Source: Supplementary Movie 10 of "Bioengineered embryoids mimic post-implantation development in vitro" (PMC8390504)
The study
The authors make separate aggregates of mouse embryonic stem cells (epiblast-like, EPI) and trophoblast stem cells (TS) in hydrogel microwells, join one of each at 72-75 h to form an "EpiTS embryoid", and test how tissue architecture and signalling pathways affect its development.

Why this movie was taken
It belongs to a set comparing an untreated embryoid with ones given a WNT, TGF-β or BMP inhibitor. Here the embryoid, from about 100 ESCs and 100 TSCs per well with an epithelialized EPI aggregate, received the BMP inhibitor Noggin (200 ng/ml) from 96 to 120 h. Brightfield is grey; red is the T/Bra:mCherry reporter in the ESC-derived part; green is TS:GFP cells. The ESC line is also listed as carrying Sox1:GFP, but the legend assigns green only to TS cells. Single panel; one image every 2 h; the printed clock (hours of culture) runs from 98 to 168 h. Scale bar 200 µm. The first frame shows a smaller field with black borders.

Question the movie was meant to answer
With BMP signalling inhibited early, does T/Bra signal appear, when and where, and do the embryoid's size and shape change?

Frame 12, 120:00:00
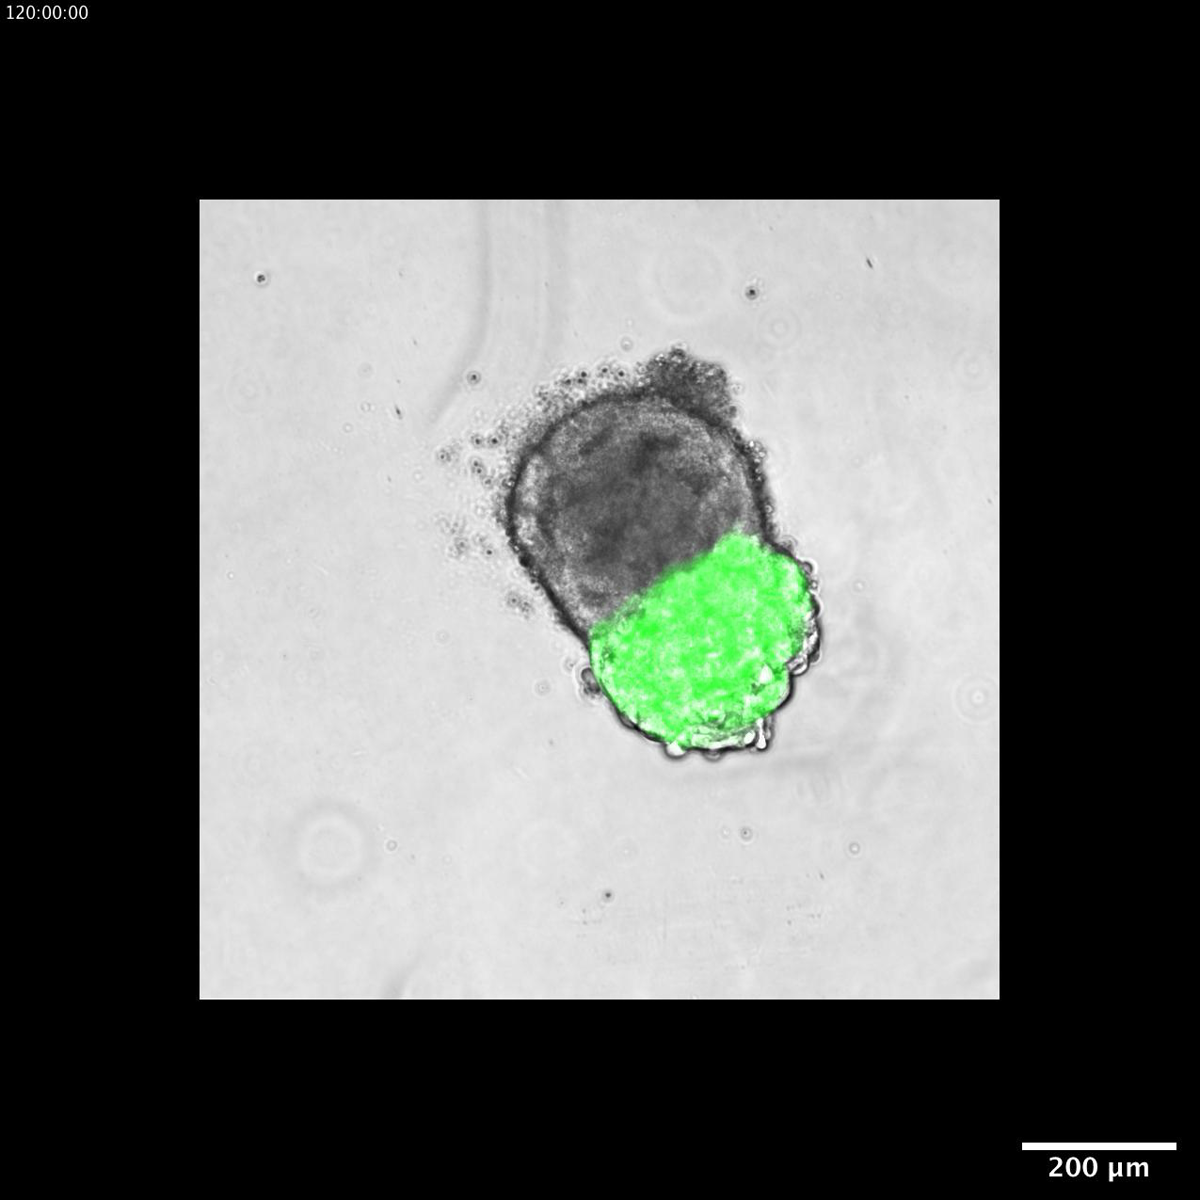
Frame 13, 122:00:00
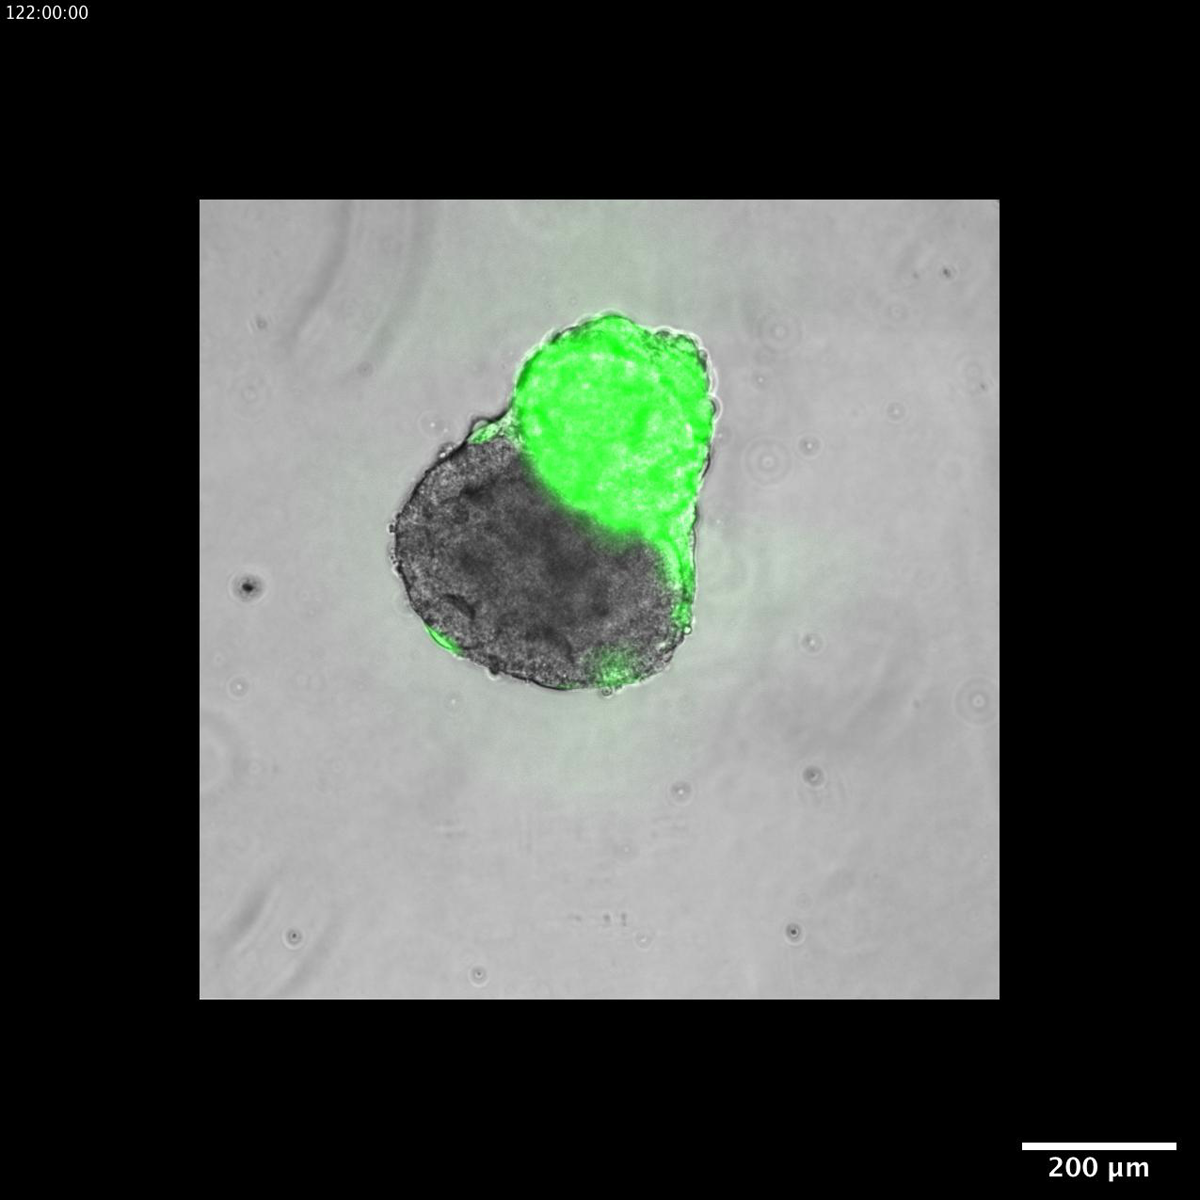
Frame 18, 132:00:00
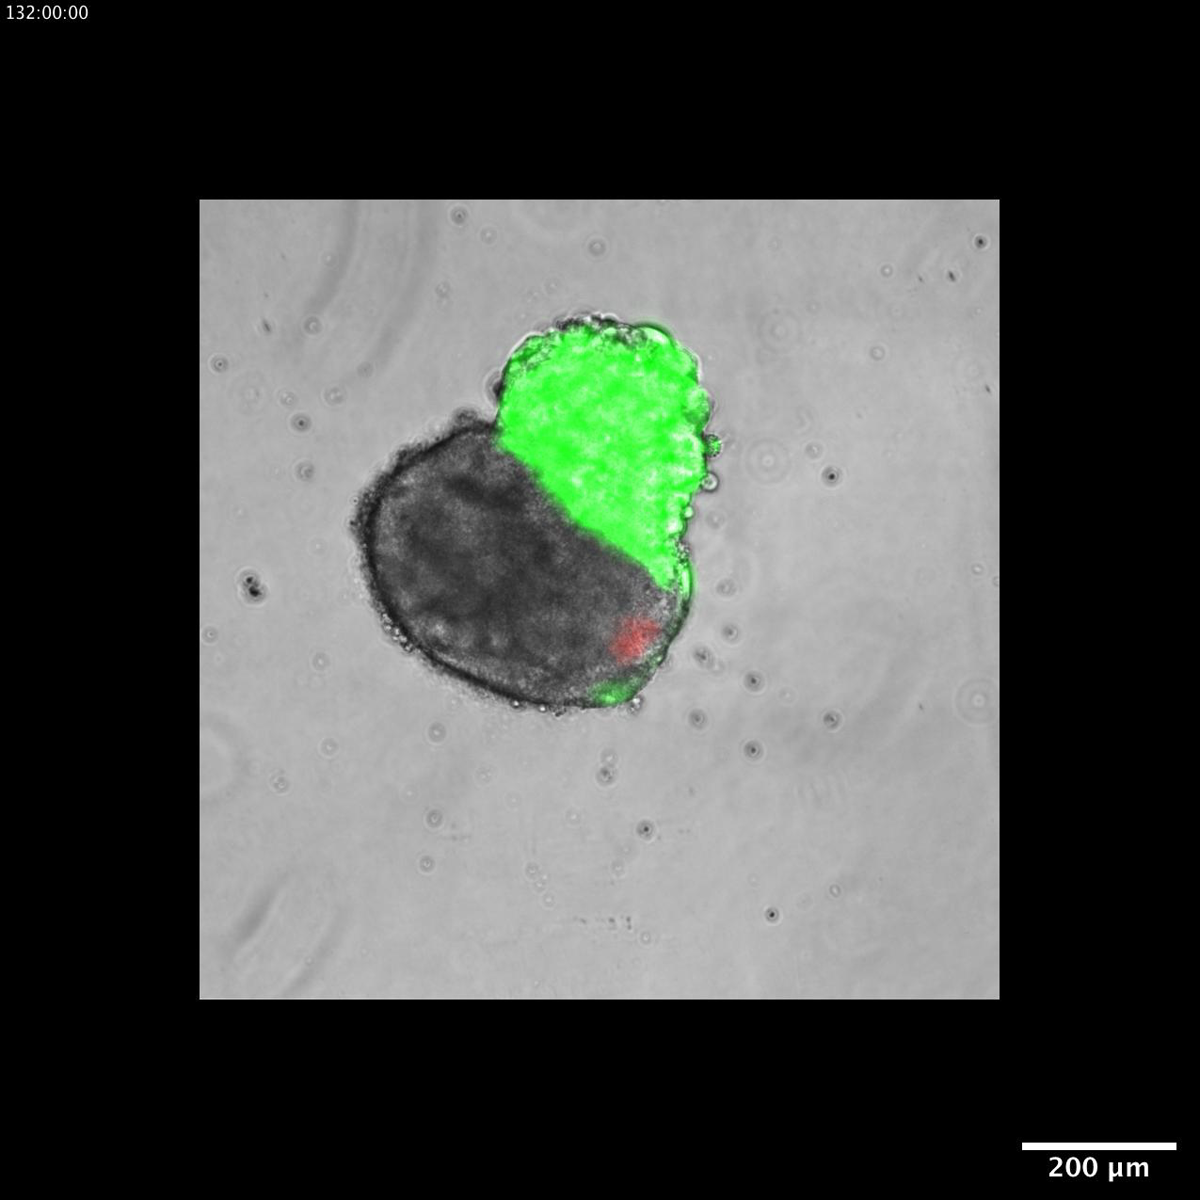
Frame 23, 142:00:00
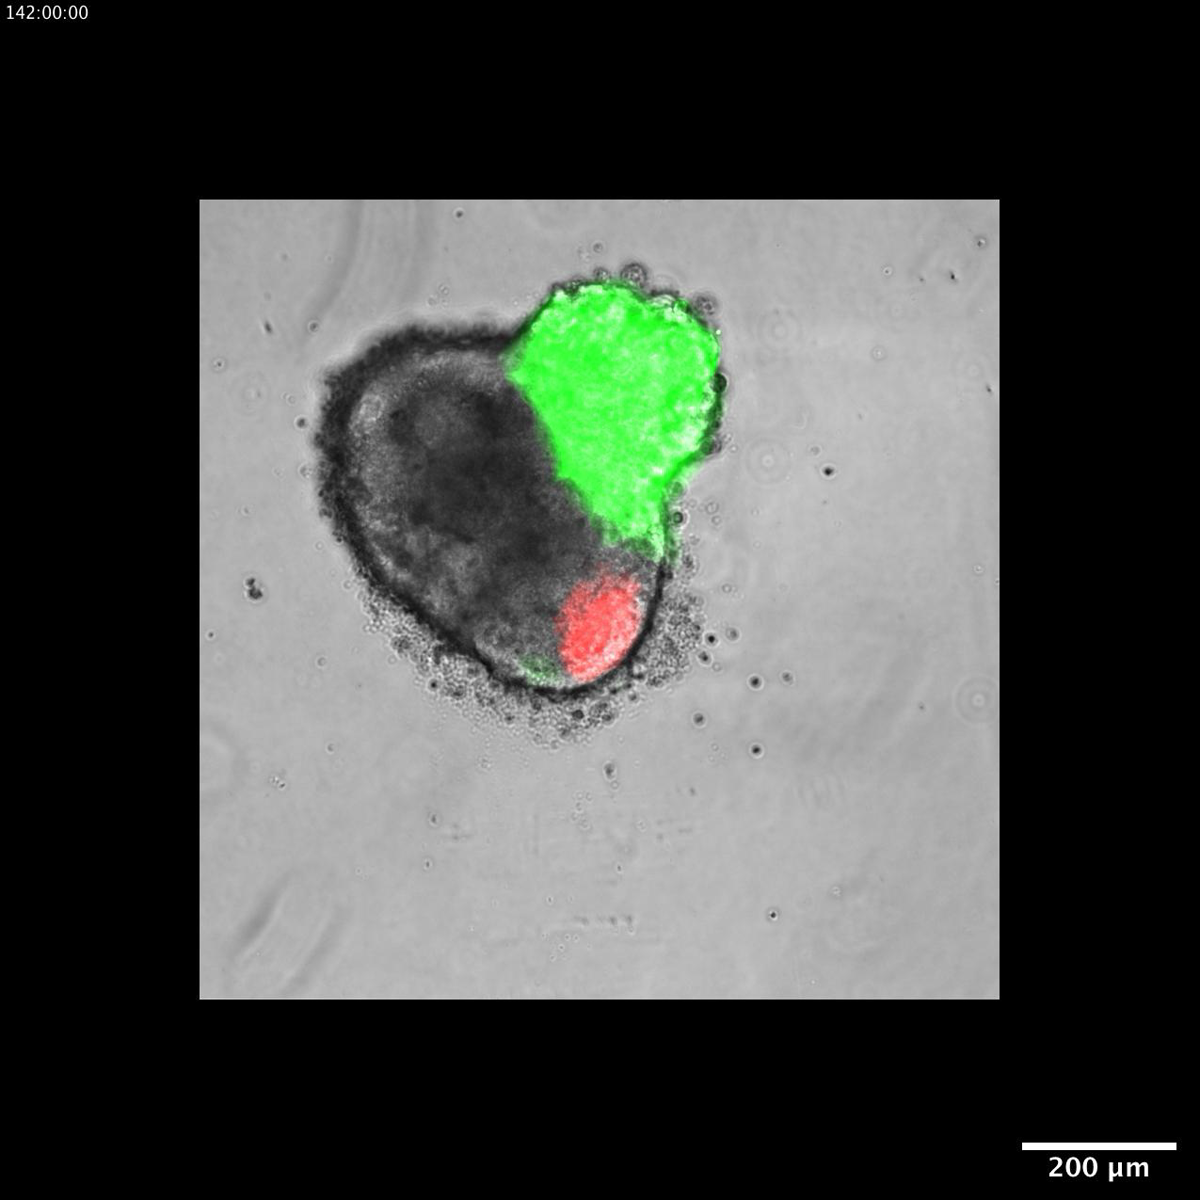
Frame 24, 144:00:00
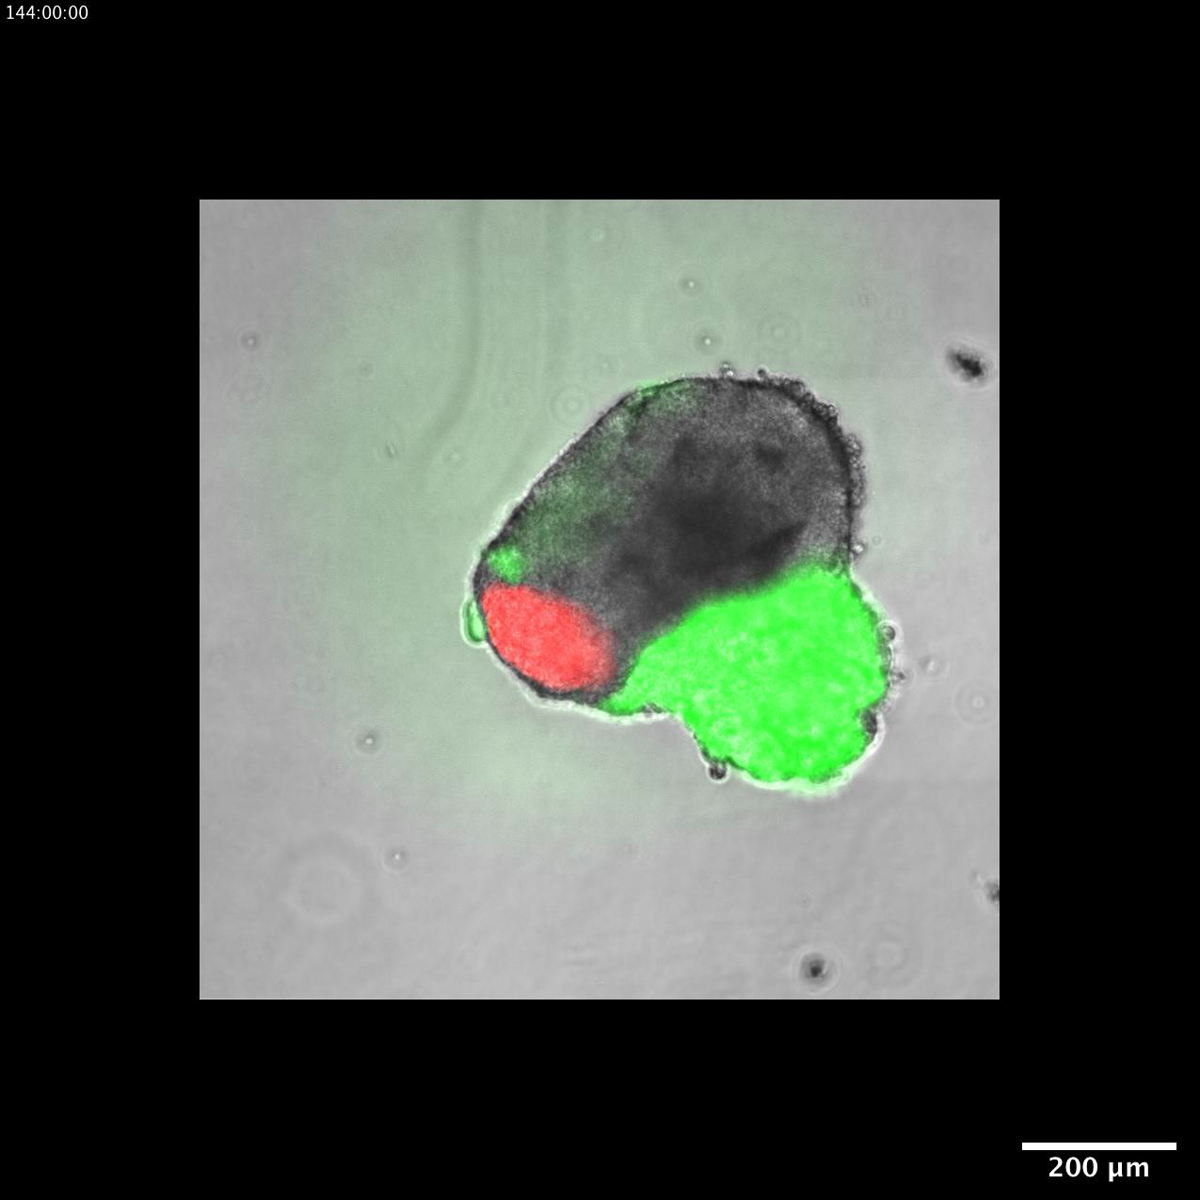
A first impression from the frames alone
T/Bra starts beside a small GFP-positive outpost that was already there, rather than along the main TS interface. Frames: from 122 h a small GFP cluster sits on the EPI flank, separated from TS by GFP-negative wall, with the TS tongue ending on the same flank. About 8 h later T/Bra:mCherry appears in the tissue between these two GFP-positive places, while EPI along the broad interface stays negative. The cluster still borders the domain on its distal side as the domain grows to 142 h. Known: trophoblast is a BMP source and BMP can induce WNT in epiblast. Inference: a few displaced TS cells may act as a local source, or may damage or open the epithelium so that ligands reach basolateral receptors, and so decide where symmetry breaks. If the cluster is instead Sox1:GFP, a neural-like patch is forming right beside the T/Bra founder site, which would also need explaining. The second GFP spot at 122 h lies elsewhere without T/Bra, so a GFP outpost is not sufficient.

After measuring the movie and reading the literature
Streak-like patch starts beside scattered trophoblast cells
In one mouse stem-cell embryoid the first cells to switch on a gastrulation gene lie beside a trail of stray green, probably trophoblast, cells, but the other three embryoids checked show no such outpost beside their first patch, so nothing shows that the trail causes it.

No test of cause was possible here, and the comparison I could run went against the idea: none of three other independent embryoids has a GFP outpost beside its first T/Bra patch (0 of 3).

In these embryoids an epiblast-like ball is joined to a trophoblast ball and is expected to switch on T/Bra on one side, near the trophoblast. The reader noticed that here the first T/Bra cells lie beside a small GFP spot on the epiblast wall.

The spot is real in this one embryoid. It is seen from 122 h, and T/Bra stays at noise until 130 h. The first patch is 71 µm from the main trophoblast body and 44 µm from the spot; 9% of the epiblast is closer to the spot. But the spot is not isolated. A faint film of GFP links it to the trophoblast tongue, and part of the film is nearer to the first T/Bra cells than the spot is. When it arrived is unknown, because display and orientation change between 120 and 122 h. Two other GFP pieces at 122 h have no T/Bra. I infer a trail of trophoblast cells; Sox1:GFP is unlikely.

T/Bra starts at one corner of the contact in all four independent movies and in the paper's figures. In the control, Movie 7, the wall patch starts 72 µm from trophoblast with no detached green piece in that or the two preceding frames. Corner onset is therefore ordinary, and fits basolateral BMP receptors sensing ligand at the epithelial edge. Trophoblast fringe occurs at the T/Bra corner in three of three measurable movies, but at the opposite corner in the same three, so it does not predict the side. In Movie 7 small pieces come near the later site a few hours before, so a weak bias, or a loosening epithelium that attracts both, is not excluded.

A separate matter affects any use of this film. Supplementary Movies 8 and 9, described as Dkk1 and LeftyA, match this Noggin movie pixel for pixel in 36 of 36 frames as supplied here; Movie 8 only runs on to 186 h. I infer that at least two of the three labels are wrong for these files. The treatment is thus unknown from the movies, and no argument from BMP inhibition can be made. This says nothing about the plotted counts.

What is left beyond the paper is one embryoid with a trail on the T/Bra flank. The next step is to score trail against onset corner in many embryoids, in 3D.

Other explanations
1. TS trail acts as a local ligand source or opens the epithelium and selects the site: about 15%. For: precedes displayed T/Bra in this embryoid; small fringe precedes it at the same corner in Movie 7; paper shows contact needed and Bmp4 beads induce T/Bra. Against: 0 of 3 other movies have an outpost; fringe at the non-T/Bra corner in 3 of 3; 2 of 3 GFP places at 122 h have no T/Bra. Untested mechanism.
2. Common cause: a flank whose epithelium is loosening lets TS cells spread and also expresses T/Bra: about 12%. For: paper reports loss of E-cadherin/Pdx epithelium and local laminin loss in the T/Bra domain. Against: nothing in the movie reports epithelial state.
3. The spot is Sox1:GFP: about 3%. For: the ESC line carries it. Against: the spot merges with a film leading to the TS tongue, and at 168 h, when the paper finds broad Sox1, this display shows only small green patches outside TS. No marker test possible.
4. Display artefact: negligible for the spot existing; but its absence before 122 h is not evidence.
5. Noggin-specific effect: cannot be assessed (identical film under three captions).

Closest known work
Nearest: PMC8390504 (source, opened). Same: one-sided T/Bra by TS, contact needed, Bmp4 beads induce. Left as new: only that, in 1 embryoid, a TS trail lies on the T/Bra flank.
PMC6778081 (opened): basolateral BMP receptors make signalling run inward from the epiblast edge by the ExE, and mislocalized receptors give ectopic signalling. Supports an edge start; no stray trophoblast, no embryoid T/Bra onset.
PMC8172561 (opened): a BMP4-treated ESC aggregate expressing WNT3 and NODAL organizes a merged naive aggregate. Same local-source logic, but engineered and ESC-derived.
PMC6176930 (abstract only): confinement positions a T-positive population; no trophoblast.
PMC9481465 (abstract only): cadherin code sorts TS from ES cells; abstract does not link mis-sorted TS cells to T.

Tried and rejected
Movies 8 and 9 as drug comparisons: rejected, pixel-identical for 36/36 frames (separate files, Movie 8 has 45 frames). Background registration across the 120-122 h and 142-144 h breaks: inconclusive, so that it is the same embryoid throughout rests on shape and on T/Bra flanked by GFP in frames 23-25. First EPI mask took the whole frame; its EPI fractions are discarded and were redone in a check. Movie 4 red measurements are dominated by haze and its fringe printout was cut off; the frames printed (14, 16) show more fringe far from T/Bra than near, uncalibrated. Movie 5 distances are uncalibrated. Movie 7 central red at 124-144 h is diffuse in the dark core; not counted as the wall onset, but it could be early or out-of-focus T/Bra, in which case Movie 7 onset is earlier and its match to this movie is weaker. Low thresholds at frame 13 include background haze.

